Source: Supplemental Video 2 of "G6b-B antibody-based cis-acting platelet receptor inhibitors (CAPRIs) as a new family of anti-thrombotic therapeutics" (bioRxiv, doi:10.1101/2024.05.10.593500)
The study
The authors build fragments called CAPRIs, designed to link the inhibitory platelet receptor G6B to an activating receptor, either the collagen receptor GPVI or the Fc receptor CD32A, and test what they do to platelet function.

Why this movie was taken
It is one of eight flow movies comparing untreated blood with blood given different fragments. Whole blood from a healthy donor, anticoagulated with hirudin, was treated with 0.2 µM G6B-GPVI v1 CAPRI for 15 min at 37°C, then perfused over collagen (coated at 200 µg/ml) at 1,500 s-1 and 37°C. The v1 fragment is designed to bind GPVI outside its ligand-binding site. Label-free DIC microscopy, single grey panel; no fluorescent marker. The printed clock runs from 00:00 to 05:00 (min:s), 31 frames, so about 10 s apart. No scale bar; videocandy.com is a watermark. The frames carry no treatment label, so the treatment rests on the file's caption number and order.

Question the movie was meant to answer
Do platelets adhere and accumulate on collagen fibrils under flow in blood given this fragment, and how does this change over 5 min?

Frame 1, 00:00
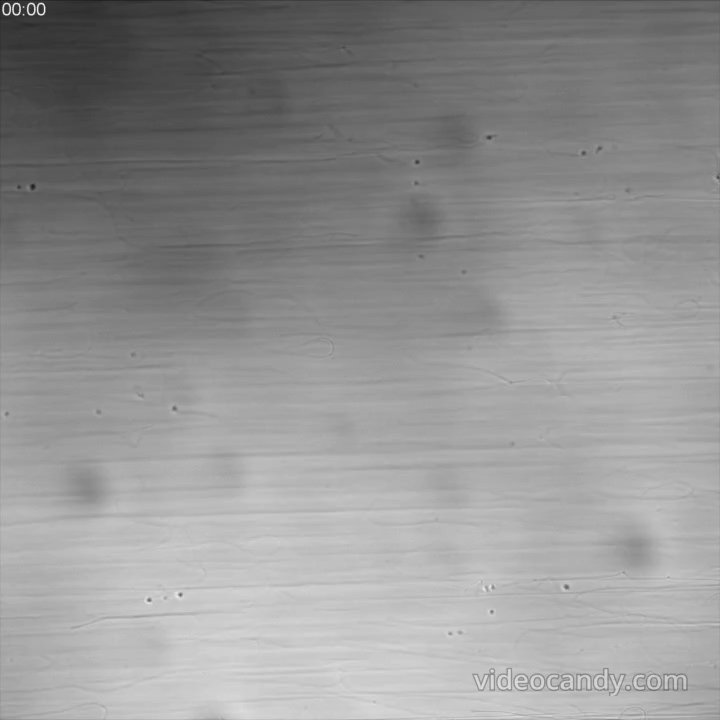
Collagen fibrils, normally hidden in the vessel wall, here serve as the wound surface for flowing blood. At 1,500 s⁻¹, platelets move too fast to bind collagen directly. In normal blood, von Willebrand factor from plasma coats the fibrils and slows platelets through GPIb. GPVI then clusters on collagen and signals through the ITAM of its FcRγ partner, via Syk and PLCγ2. This raises calcium, activates the integrins α2β1 and αIIbβ3, and releases ADP and thromboxane that recruit further platelets. Hirudin blocks thrombin, so growth should depend largely on this collagen route and its secreted signals. G6B carries ITIMs that recruit the phosphatases SHP1 and SHP2. The fragment is meant to hold G6B beside GPVI, probably damping its signal while leaving the collagen-binding site free, so the test is whether platelets still stick and pile up.

At the start, the collagen is almost bare: thin, sometimes curved fibrils are exposed, and only a couple of dozen small, separate bodies lie on or between them. Most are probably the first captured platelets, though without a label some could be debris. None forms an aggregate. The fine parallel streaks probably combine aligned fibrils with red cells blurred by flow. One frame cannot yet show any drug effect.

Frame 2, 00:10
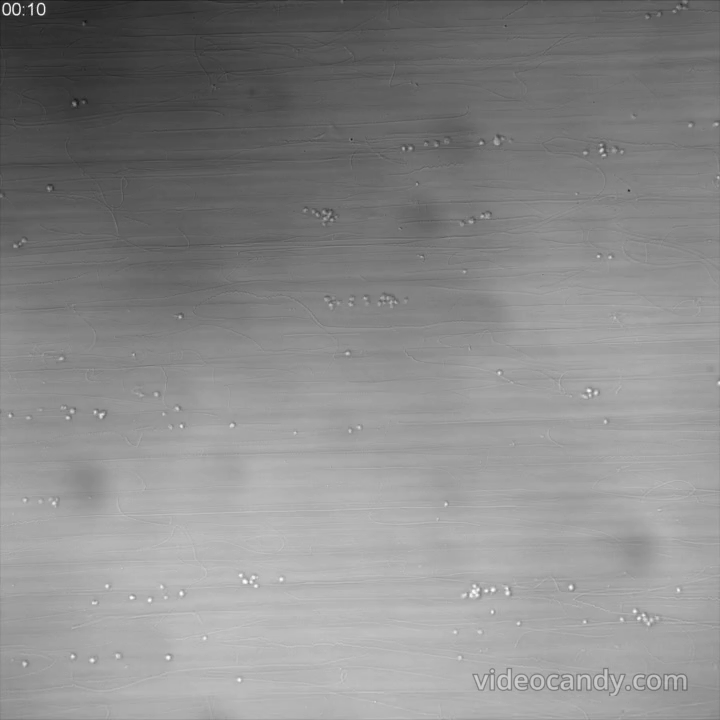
Platelets are now being captured quickly. Within 10 s the couple of dozen bodies have become roughly a hundred or more, and several spots on once-bare collagen hold groups of about five to a dozen. Some first-frame bodies persist, including two in a row low on the collagen, so at least some attachments withstand this shear. The switch from dark to bright centres is a focus change, not activation.

Capture therefore survives the treatment, as expected if GPIb–VWF tethering and GPVI's collagen site remain free. Groups and rows run along the streaks, while many curved fibrils stay empty. Platelets probably arrest where VWF-coated collagen is most adhesive, and arrested cells then catch neighbours through VWF or αIIbβ3.

Most platelets remain round and individually resolvable, with no dense thrombus. That could reflect damped GPVI signalling, but is equally expected this early, so whether the groups grow or break up matters next.

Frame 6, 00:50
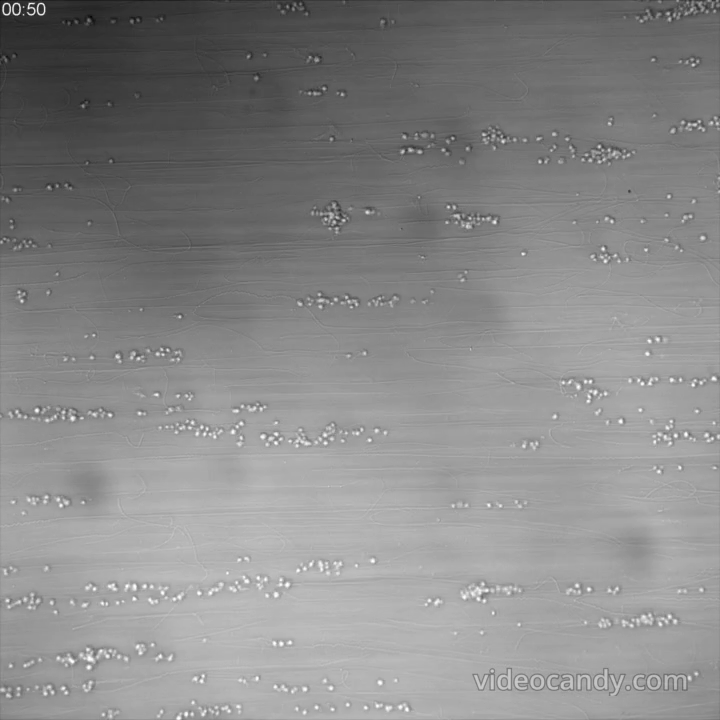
Platelets keep accumulating and mostly stay put, so the groups grow rather than break up. Over 40 s their number rises several-fold, from about a hundred to several hundred, and the collagen they cover rises from about 3% to 12%. Isolated cells become rows, rows lengthen and join, and new ones start on collagen that was bare. Growth is uneven: the row low on the collagen keeps filling in, while the short row midway up gains few cells after the first 20 s.

New arrivals gather beside attached platelets, while many curved fibrils remain empty. This supports secondary capture: a bound platelet probably offers VWF and active αIIbβ3, and releases ADP and thromboxane. Rows aligned with flow could reflect aligned fibrils, or platelets slowed at one cell and caught just downstream.

A few groups are now compact and may be starting to stack, but most platelets remain round and separately visible, without obvious spreading or fusion. Adhesion is not blocked, but it is slow. In the study's untreated movie platelets already cover about three times as much collagen at 00:50, much of it in broad clusters, so youth alone does not explain these sparse deposits. Dampened GPVI signalling fits, although donor and field may also differ.

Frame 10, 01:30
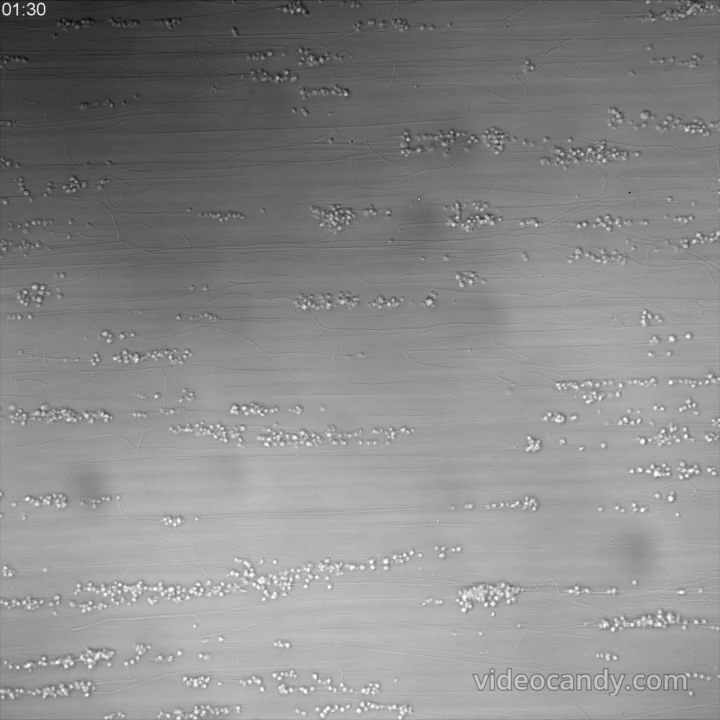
Attached platelets are now building small aggregates, and more than half of the newly covered surface lies within a cell or two of a deposit. Low on the collagen, two neighbouring rows have filled in and joined into one long band. The densest group near it has thickened along the row of cells that trailed from it, until its platelets overlap, which suggests stacking. Elsewhere loose handfuls have gained cells and become compact knots, probably as αIIbβ3 bonds hold the newcomers.

Most attachments last, but a few platelets vanish within 10–20 s, and lone cells are not clearly less secure than those in small groups. At 01:00 a larger blood cell, probably a leukocyte or red cell, is held at one point and drawn out by shear into a teardrop; it is gone by 01:10. Its bulb shows which way is downstream, and that it was stretched rather than firmly stuck. New rows still seed bare collagen, but many curved fibrils stay empty.

So v1 has not abolished aggregation, but it appears to delay it. Platelets in the study's untreated movie cover about half the collagen at 01:30, against about 17% here, and already form broad mounds. Most deposits here remain shallow and granular, consistent with partial GPVI damping.

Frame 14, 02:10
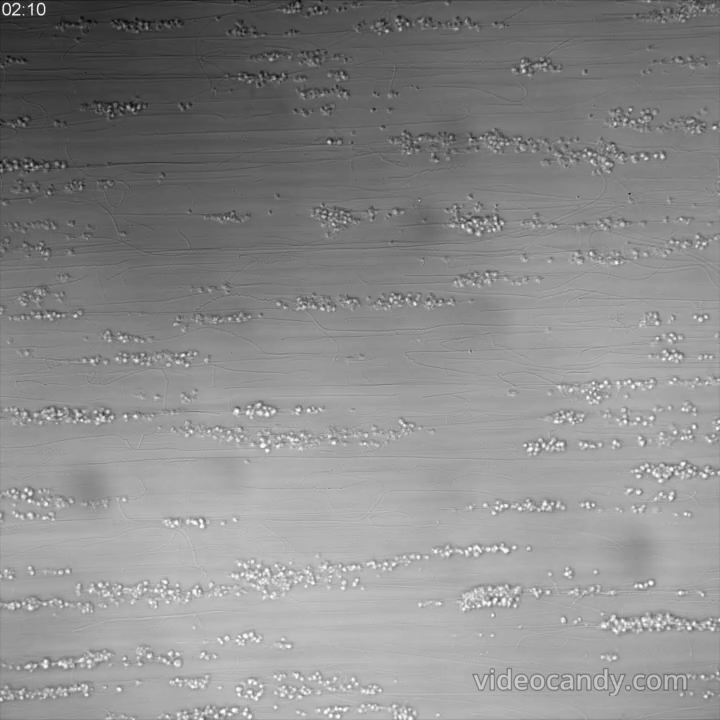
Platelets are now extending existing deposits mainly along one end, the downstream end if the teardrop cell at 01:00 shows the flow direction. Of the newly covered collagen lying just beyond an end of a deposit, about three times as much is downstream as upstream. A compact knot beside the densest aggregate keeps its near edge while gaining a tail of a dozen or so cells. The thin end of the long lower band advances the same way, and two groups higher up become bridged. Attached platelets probably slow passing cells in their wake, where exposed VWF, active αIIbβ3 and released ADP could hold them. The one-sidedness favours this over aligned fibrils alone, though fibrils may still guide the rows. Untreated platelets show a similar bias, so v1 does not create it.

The densest aggregate behaves differently: its outline barely expands. Its platelets look blurred at 01:50 and 02:00 because focus shifts, and are separable again at 02:10, so tighter packing is not shown.

New rows also fill sparse collagen: about a third of the newly covered surface lies away from any deposit. Most deposits remain low and granular, whereas untreated blood has tall mounds by this time. Damped GPVI signalling fits this shortfall but is not reported directly.

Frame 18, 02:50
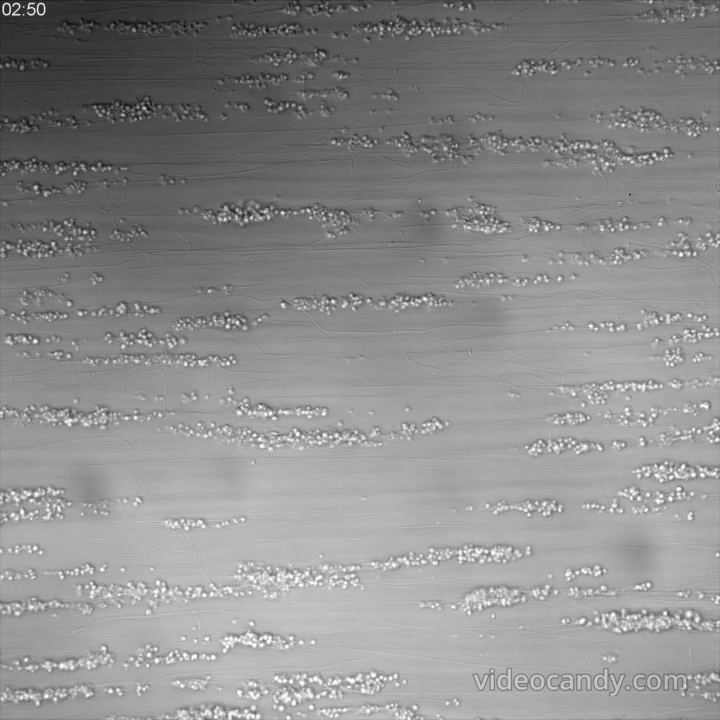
Platelet recruitment is now accelerating at some deposits, so v1 has not stopped attached cells from capturing more. In the upper half, a thin row of about a dozen platelets gains little up to 02:10, begins to fill at 02:20, and nearly triples its area by 02:50. It becomes a crowded aggregate that almost bridges to the next group downstream. Its cells now overlap, which suggests stacking. A slow start followed by a burst fits local feedback: released ADP and thromboxane probably activate αIIbβ3 on more cells, each offering fibrinogen or VWF to the next. Chance arrivals could also contribute.

Most other gains are tails reaching the same way as before, plus filled gaps, as in the lower band, whose far end broadens. A few platelets also seed a bare stretch from 02:20 and grow into a loose row.

Growth is not universal: the densest aggregate holds its outline, and a nearby row barely changes. Most platelets remain separately visible, so the loose texture persists. Platelets cover about 30% of the collagen, less than half the cover in the untreated movie, where tall mounds already bend the flow. v1 therefore appears to slow growth, probably by damping GPVI, without stopping it.

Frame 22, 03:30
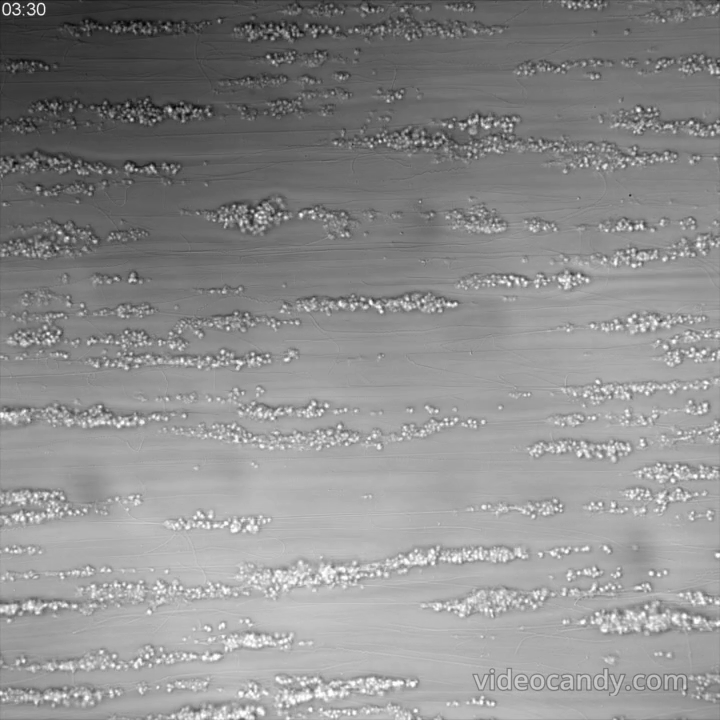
Platelets are now thickening established aggregates as well as lengthening rows, so activation signals probably still pass between cells in v1-treated blood. The upper aggregate that surged by 02:50 barely lengthens, but from 03:10 it bulges sideways into a heaped clump of overlapping cells. Platelets are probably stacking there, held by αIIbβ3 and perhaps drawn in by actomyosin. The densest low aggregate, which held its outline until 02:50, also widens, by about a sixth in area.

Tails still advance the usual way: the long lower band gains a broken line of cells beyond its far end by 03:20. The knot beside the densest aggregate instead fills the gap at its opposite end, absorbing a few platelets already attached there, so growth is not only downstream. A few scattered cells beside an upper row become a crowded strip by 03:30, showing that capture remains fast. Beyond the downstream end of another row, the streaks of passing blood cells begin to bend.

Many thin rows and single cells barely change. This unevenness fits local ADP and thromboxane feedback. Any GPVI damping is incomplete or bypassed, yet growth still lags: cover is about 35%, under half that in the untreated movie, where broad mounds dominate.

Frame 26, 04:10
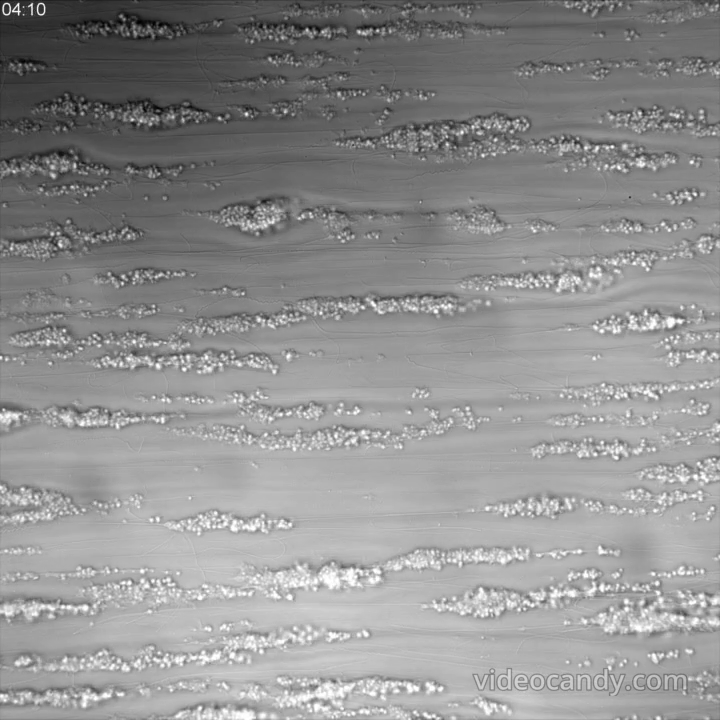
Platelets are now building several thrombi high enough to disturb the blood stream. Streaks that were straight or only slightly bent at 03:30 now curve clearly around the large upper aggregate and past the downstream end of a nearby row, so at least these streaks trace flowing blood cells rather than fibrils. At that end, newly added platelets lie out of focus, suggesting they sit above the surface layer.

The upper aggregate's ragged sideways bulge becomes a tighter, tapered mass, probably through αIIbβ3 bonds and actomyosin pull, with shear shaping it. Looser bonds can still shift: a small row gains a rounded cluster by 03:40, which by 03:50 has become an elongated strip, through rearrangement, new capture or both.

Neighbouring deposits also merge: two parallel upper strands close much of their gap, and two mid-height rows form one band. Some thin rows and much collagen still gain little. Three-dimensional growth therefore persists with v1, but late: untreated platelets bend the streaks by about 01:30. This supports partial damping of collagen signalling rather than a complete block, although the movie does not report GPVI activity.

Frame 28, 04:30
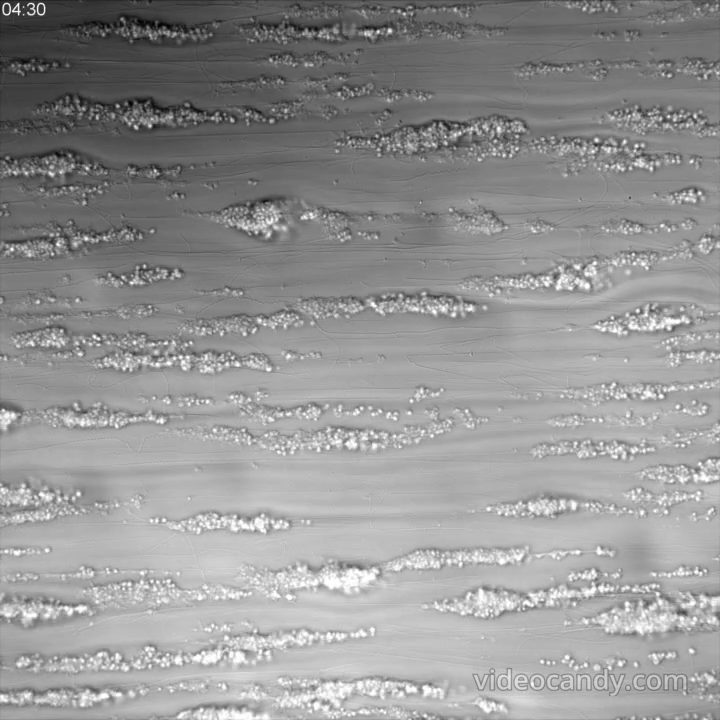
Platelet deposits are now tightening and thickening more than they are spreading, since the covered collagen stays near 39%. A long mid-height band that was nearly continuous develops narrow breaks by 04:30, as its cells draw into denser segments. Several rows shorten in the same interval, and a small group near the downstream edge becomes a compact knot. Actomyosin pulling on αIIbβ3 bonds probably gathers the cells, although shear stripping weakly held platelets could also open gaps. Row mergers like the one I noted at 04:10 may therefore be temporary.

Height is still gained locally. In the long lower band, one stretch heaps up into a dense knot, and nearby streaks start to curve around it. The upper aggregate gains blurred cells on its downstream flank, so it stands high in the stream. The raised downstream end of one row loses part of its loose, out-of-focus fringe while its core stays packed, through inward pull or loss.

Capture on the surface continues modestly: a tiny cluster on sparse collagen gains a short tail, and scattered cells low down become a beaded row. Apparent contraction suggests that these platelets remain activated despite v1, even if GPVI signalling is partly damped.

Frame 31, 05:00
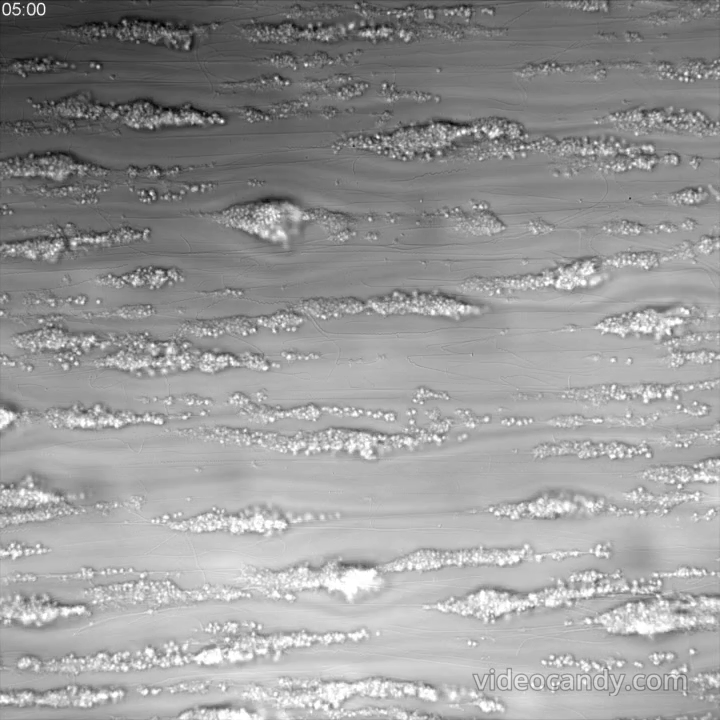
Platelets are now stacking on the tallest thrombi while the deposits hardly spread: covered collagen rises only from about 38.6% to 39.4% in the last 30 s. The upper aggregate fills its loose downstream flank by 04:50 and becomes a dense, blunt mass joined to the group behind it. The knot in the long lower band grows into a tall, compact heap, and streaks of passing cells now bow around it. New cells are probably joining through αIIbβ3, while actomyosin pulls them together.

Contact also spreads sideways: platelets bridge two mid-height rows by 04:40, and the lower row then gains a loose fringe. A few scattered cells in the upper half become a short row. The breaks I noted at 04:30 remain, with rounded segment ends, which fits lasting contraction more than a passing gap. Another long upper row separates by 04:40, through contraction or shedding.

Adhesion and three-dimensional growth persist with v1, despite much bare collagen. In the untreated movie, tall thrombi occupy about three-quarters of the field well before this, so platelet accumulation is clearly smaller here. GPVI damping through G6B is the intended explanation, but competition from established deposits for arriving platelets may also limit late spread.

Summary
Platelets from blood treated with v1 build thrombi on collagen under arterial-range shear, but fewer, later and smaller ones than in the study's untreated movie. In normal blood, collagen-bound VWF slows platelets through GPIb. GPVI then signals through Syk and PLCγ2 to activate integrins and release ADP and thromboxane, while hirudin removes thrombin's contribution. v1 is meant to bring G6B's phosphatases, SHP1 and SHP2, to GPVI without covering its collagen site.

At 00:00 the collagen is almost bare. Platelets number about a hundred by 00:10 and several hundred by 00:50, mostly in rows along the flow. From 01:30 to 02:10 rows join and extend mainly downstream. From 02:20 one upper row fills into a crowded aggregate, heaped by 03:30. By 04:10 several thrombi are tall enough to bend clearly the streaks of passing blood cells. Covered collagen rises steadily to about 38% at 04:00, then barely spreads. Some deposits tighten and break at 04:30, probably through actomyosin contraction or shedding, while the tallest keep heaping up to 05:00 beside many low rows and much bare collagen.

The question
Yes: platelets in this blood adhere to the collagen-coated surface and accumulate over the 5 min. They cover about 12% of it at 00:50, 17% at 01:30, 30% at 02:50 and 39% at 05:00. Spread nearly stops after 04:00, while height still increases. Attachment to individual fibrils is answered only partly, because many visible fibrils stay empty.

Accumulation is clearly reduced. Untreated platelets cover about 39% at 00:50 and half by 01:30, bend the flow by then, and later fill about three-quarters of the field with tall thrombi. The control G6B scFv fragment still allows about 69% by 05:00. Glenzocimab, which blocks GPVI's collagen site, gives a picture close to v1 (about 45%). v2 reaches a similar cover to v1 (about 38%) but its deposits stay flat. This fits v1 damping GPVI without abolishing adhesion or aggregation. In other work, a GPVI-blocking nanobody stopped thrombus formation on collagen, whereas adhesion there depended on α2β1 (PMC9804350). These are single representative movies, assigned by file order, and none reports GPVI or G6B signalling, so the size of the effect needs the replicate donors.

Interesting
1. Deposits lengthen mainly downstream (about threefold bias from 01:30 to 03:30), while many fibrils stay empty. Attached platelets may slow and capture others in their wake through VWF and αIIbβ3. Untreated platelets show a similar bias, so v1 seems to spare this step. The pattern is fairly certain, the mechanism moderately so. Label collagen and VWF, reverse flow on fresh surfaces, and block GPIb or αIIbβ3.

2. A few deposits thicken abruptly after a lag (the upper row nearly triples in area from 02:10 to 02:50), while neighbours barely change. Local ADP and thromboxane may cross a threshold, perhaps bypassing damped GPVI. Confidence is low to moderate, as chance arrivals could do this. Image calcium, and add a P2Y12 blocker or aspirin with and without v1.

3. After 04:00 the deposits nearly stop spreading, yet a few grow tall, and some rows draw into segments whose breaks persist to 05:00. Tall thrombi may intercept arriving platelets, and contraction may outpace bonding between cells, or shear may strip weak ones. The pattern is fairly certain, the mechanism not. Track labelled platelets in three dimensions at higher frame rates, with blebbistatin to inhibit myosin, and compare with untreated blood.

